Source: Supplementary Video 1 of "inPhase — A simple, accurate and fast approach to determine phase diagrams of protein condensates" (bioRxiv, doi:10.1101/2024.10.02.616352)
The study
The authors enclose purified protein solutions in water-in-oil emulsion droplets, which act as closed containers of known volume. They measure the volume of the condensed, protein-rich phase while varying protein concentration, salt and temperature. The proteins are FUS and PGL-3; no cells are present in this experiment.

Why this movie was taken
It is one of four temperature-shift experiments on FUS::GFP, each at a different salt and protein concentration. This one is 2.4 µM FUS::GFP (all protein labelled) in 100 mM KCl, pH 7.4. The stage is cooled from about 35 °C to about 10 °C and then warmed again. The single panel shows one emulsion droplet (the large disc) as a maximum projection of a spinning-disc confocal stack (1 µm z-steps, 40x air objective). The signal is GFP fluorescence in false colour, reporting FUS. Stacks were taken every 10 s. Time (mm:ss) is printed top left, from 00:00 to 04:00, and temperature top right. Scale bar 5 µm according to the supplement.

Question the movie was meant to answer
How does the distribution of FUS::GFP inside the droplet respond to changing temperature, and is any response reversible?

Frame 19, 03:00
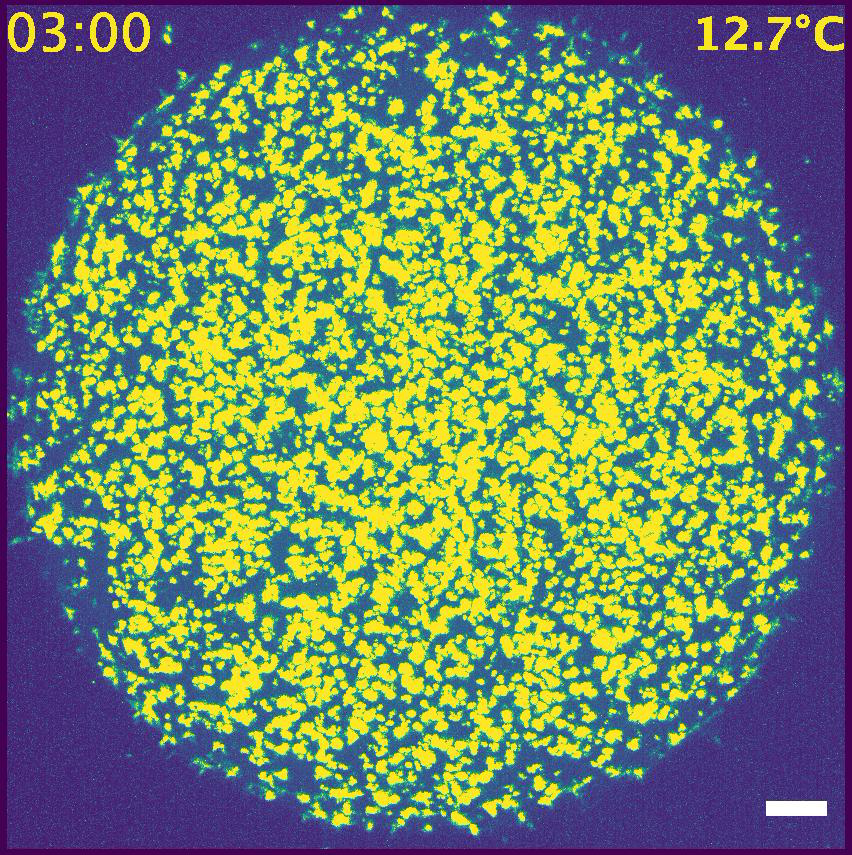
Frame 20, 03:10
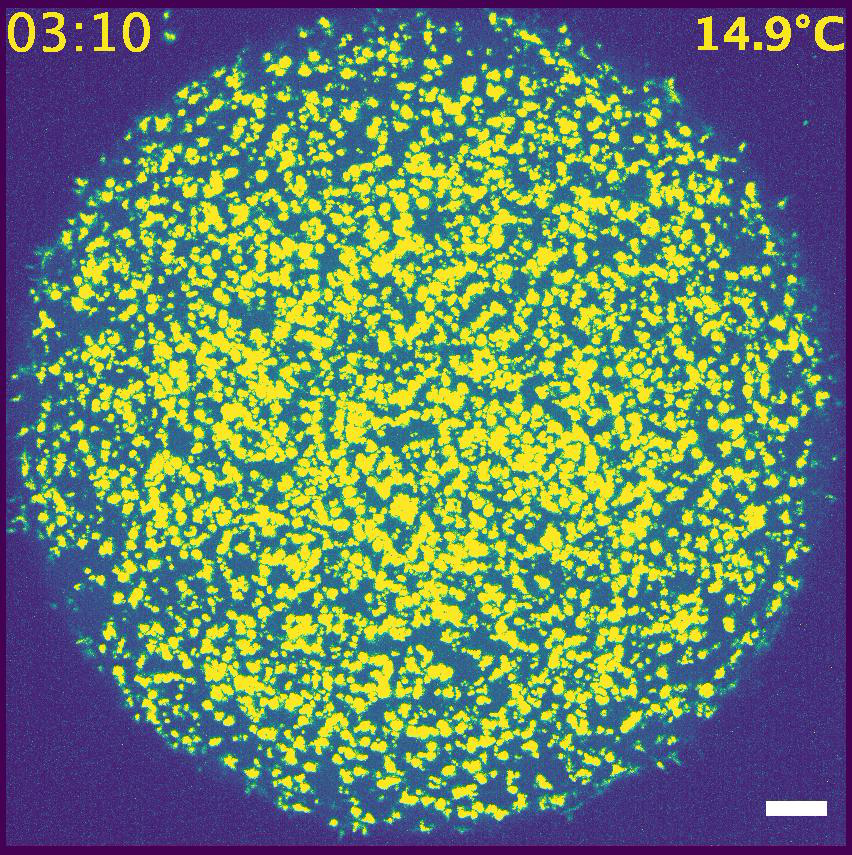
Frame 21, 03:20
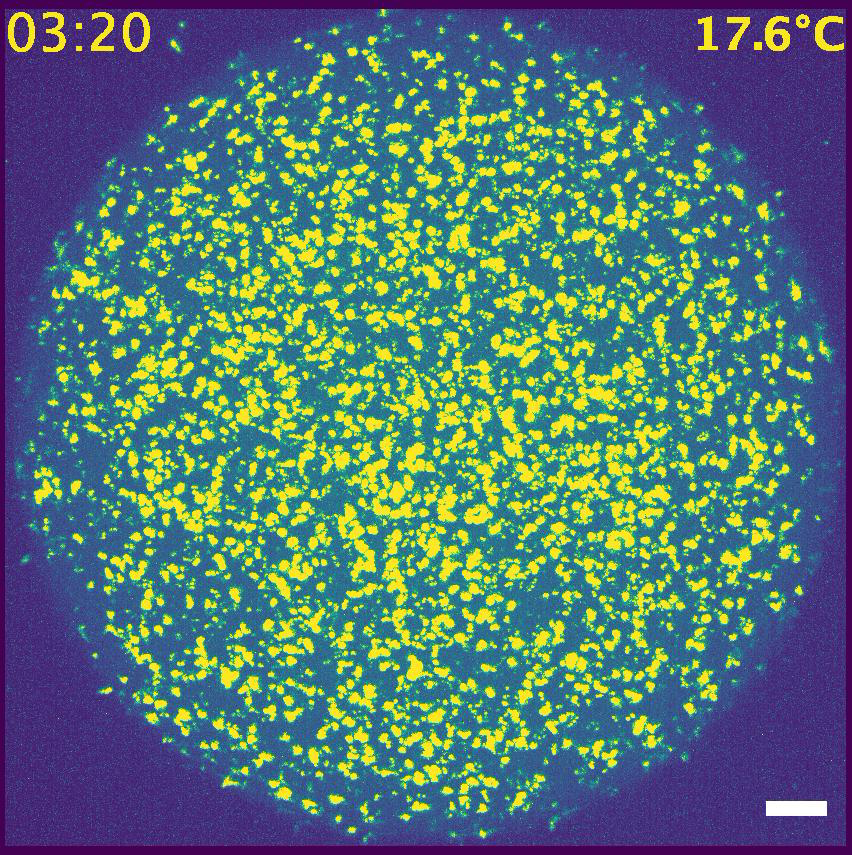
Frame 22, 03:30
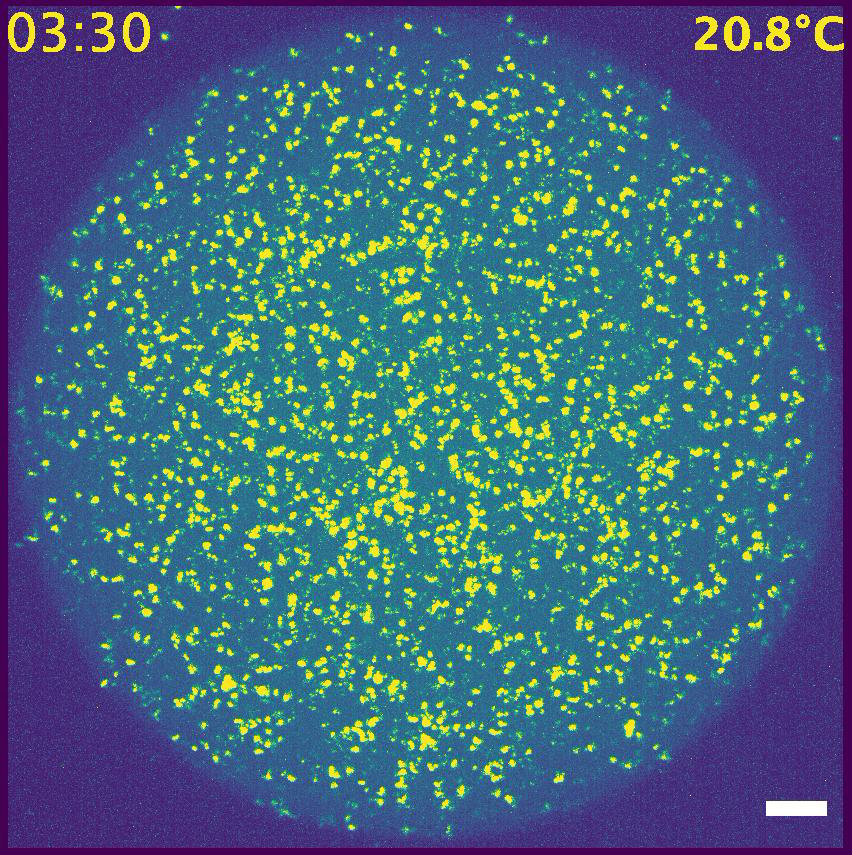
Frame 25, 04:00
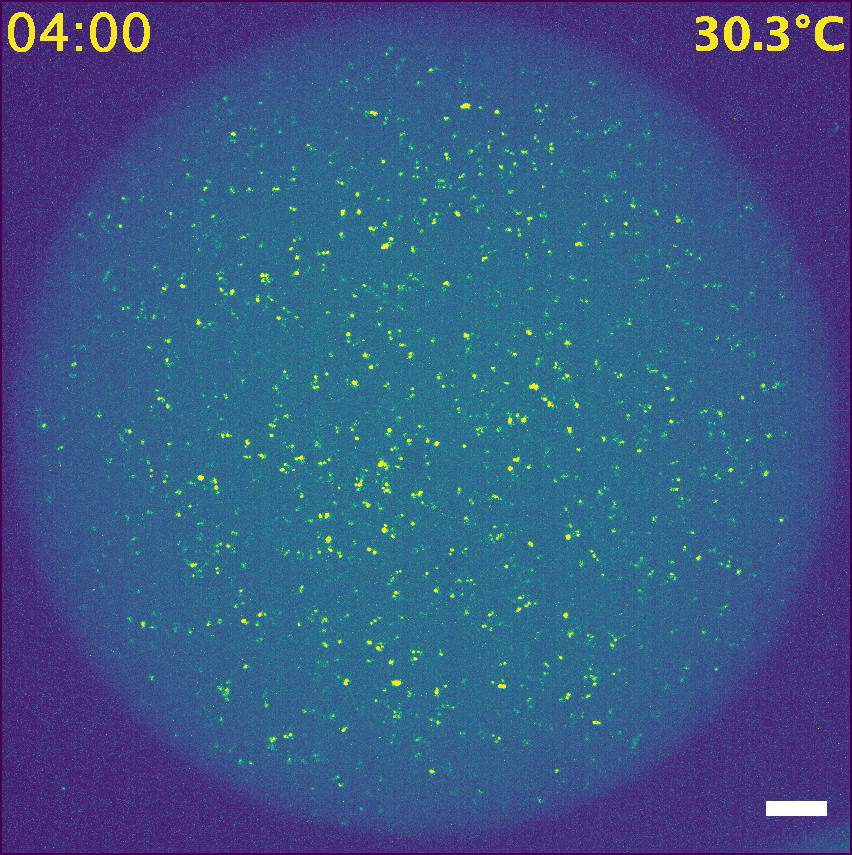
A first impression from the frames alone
A small FUS fraction remains condensed after one brief cold cycle. At 30.3 °C (frame 25) hundreds of specks remain, whereas the cooling leg had only about ten at 28.7 °C. My summary of the later part of the movie, not shown in these sheets, records more than a hundred specks lasting nearly two minutes at 35 °C without dimming. Simple reversible phase separation would return the droplet to its first frame. Late dissolution should continue to shrink them, so a less soluble sub-population, matured in about two minutes of cold, is an attractive inference. The same persistence was noted in the 150 mM but not the 200 and 300 mM KCl droplets, which hints at a low-salt dependence, although protein concentration differs too.

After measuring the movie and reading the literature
Some cold-formed FUS specks survive rewarming
After one brief cold spell most FUS protein droplets dissolve on rewarming, but in the two lowest-salt movies of four about 170-250 tiny specks are left at 35 °C, as the source paper itself reports and plots.

What could not be tested comes first: there is no uncooled droplet, no longer hold, no test of material state, and salt and protein concentration change together in all four movies. Each condition is one droplet.

FUS::GFP is soluble in this droplet at 35 °C, condenses as it cools past about 22-25 °C, and should redissolve on rewarming if separation is fully reversible. The reader noticed that it does not quite do so, and that is correct. Before cooling I count 4-8 specks; after one cycle 245 remain in the last frame. Numbers fall steeply during warming (701 at 30.3 °C, 264 at 34.9 °C), then stop: over 110 s the count trend is not different from zero and the summed signal rises slightly. The specks move between frames, are almost unsaturated, and far exceed negative-going detections.

The remnant appears in 2 of 4 movies. At 150 mM KCl it still declines by 24 % per minute, though its brightest specks stay level over the last 40 s. At 200 mM at most a handful are left, and at 300 mM none. Display gain differs fourfold between movies, so I repeated the count with thresholds scaled to dilute brightness; the pattern held (53-64, 52-59, 0-2 and 0).

A poorly soluble fraction is the best explanation at 100 mM. The saturation concentration is 4.17 µM at 30 °C, above the 2.4 µM present, and a rough estimate says sub-micrometre liquid droplets should vanish within tens of seconds. Against this, Fig. 4a plots a roughly tenfold higher partition factor at 35 °C; if literal, dissolution would be slower. Nor is it shown that the fraction matured in the cold: a few specks already exist at 35 °C in just the two movies that keep a remnant, so seeds or damaged protein would fit too.

The source paper already reports this: 'small remnants are still visible after reheating for the lower salt concentrations'. Fig. 3b circles those conditions and plots a residual volume, which I read as about 4 % and 1 % of the cold plateau. Elsewhere, FUS kept at 10 °C for 24-48 h leaves specks that survive 30 °C, whereas fresh condensates vanish (PMC11024109), and FUS LC becomes irreversible after repeated cycles (PMC4660210). Only minute-scale maturation would be new, and it is untested.

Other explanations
1. Slow dissolution of ordinary liquid droplets. For: 150 mM loses 24 %/min in count and 36 %/min in signal; possible very dense phase at 35 °C (Fig. 4a). Against: 100 mM is flat for 110 s and even the brightest 150 mM specks stay level over the last 40 s. About 15 % at 100 mM; about 40 % of the effect at 150 mM.
2. Pre-existing aggregates or seeds made visible. For: specks are present at 35 °C before cooling at 100 and 150 mM and not at 200-300 mM at the 25-unit threshold; stock was spin-filtered, but salt was lowered afterwards. Against: 245 versus 4-8; sub-resolution seeds not excluded. About 30 % (a version of the poorly soluble fraction).
3. Full GFP labelling, oxidation or light damage. Against light alone: 200-300 mM clears under the same protocol; an interaction with low salt is untested. About 10 %, overlaps with the main reading.
4. Imaging or display artefact. Negative detections, saturation, diameter, motion and gain-scaled thresholds all speak against. <2 %.
5. Salt versus protein. They change together in 4 of 4 movies. The most protein (15.9 µM) leaves no remnant, which favours salt; inference only.

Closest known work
Nearest: the source preprint 10.1101/2024.10.02.616352 (opened): same movie, same remnant, same salt pattern. Left as new: only the speck counts and the plateau at 100 mM.
PMC11024109 (opened), FUS WT and R495X cooled to 10 °C then warmed to 30 °C: fresh condensates 'rapidly disappeared', after 24-48 h some did not. Same: cold-formed FUS condensates surviving rewarming. Differs: hours-days not minutes, 5 % GFP, 5 µM, 150 mM NaCl. Its 0 h result is a counter-example to minute-scale maturation under those conditions.
PMC4660210 (opened): wild-type FUS LC gels at 4 °C and remelts at 23 °C four to five times before irreversible gelation, ALS mutants within two cycles. Same: memory of thermal cycling. Differs: LC fragment, 0.25-1 mM, bulk gel.
PMC8811844 (opened): FUS LC chilled overnight makes kinetically trapped condensates that dissolve completely at 40 °C. Same: altered cold-made state. Differs: no remnant.
PMC11288893 and PMC10183042 (abstracts only): FUS droplet ageing over days to months; FUS nanofibrils at nanomolar concentration.

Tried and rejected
Fixed dirt or hot pixels: late specks do not keep position. Noise: negative detections few. Saturation, droplet volume change: no. Unequal display gain as the cause of the salt pattern: tested, pattern survives; at the most sensitive scaled threshold (1.31 µM-equivalent) 200 mM shows 1-4 before and 11-13 after, so a very small faint remnant there is possible, while 300 mM shows no increase (17-30 before, 10-18 after, with 7 negative detections). Faint single-pixel dots as seeds: 95-105 before and 512-525 at the end at 100 mM, but 10-17 % of the pre-cold dots match rigidly between frames and noise contributes; not used. Tracking: not possible at 10 s sampling. The +7 %/min signal rise at 100 mM: not claimed as growth. Cold-phase counts: not used, field saturated and merged.

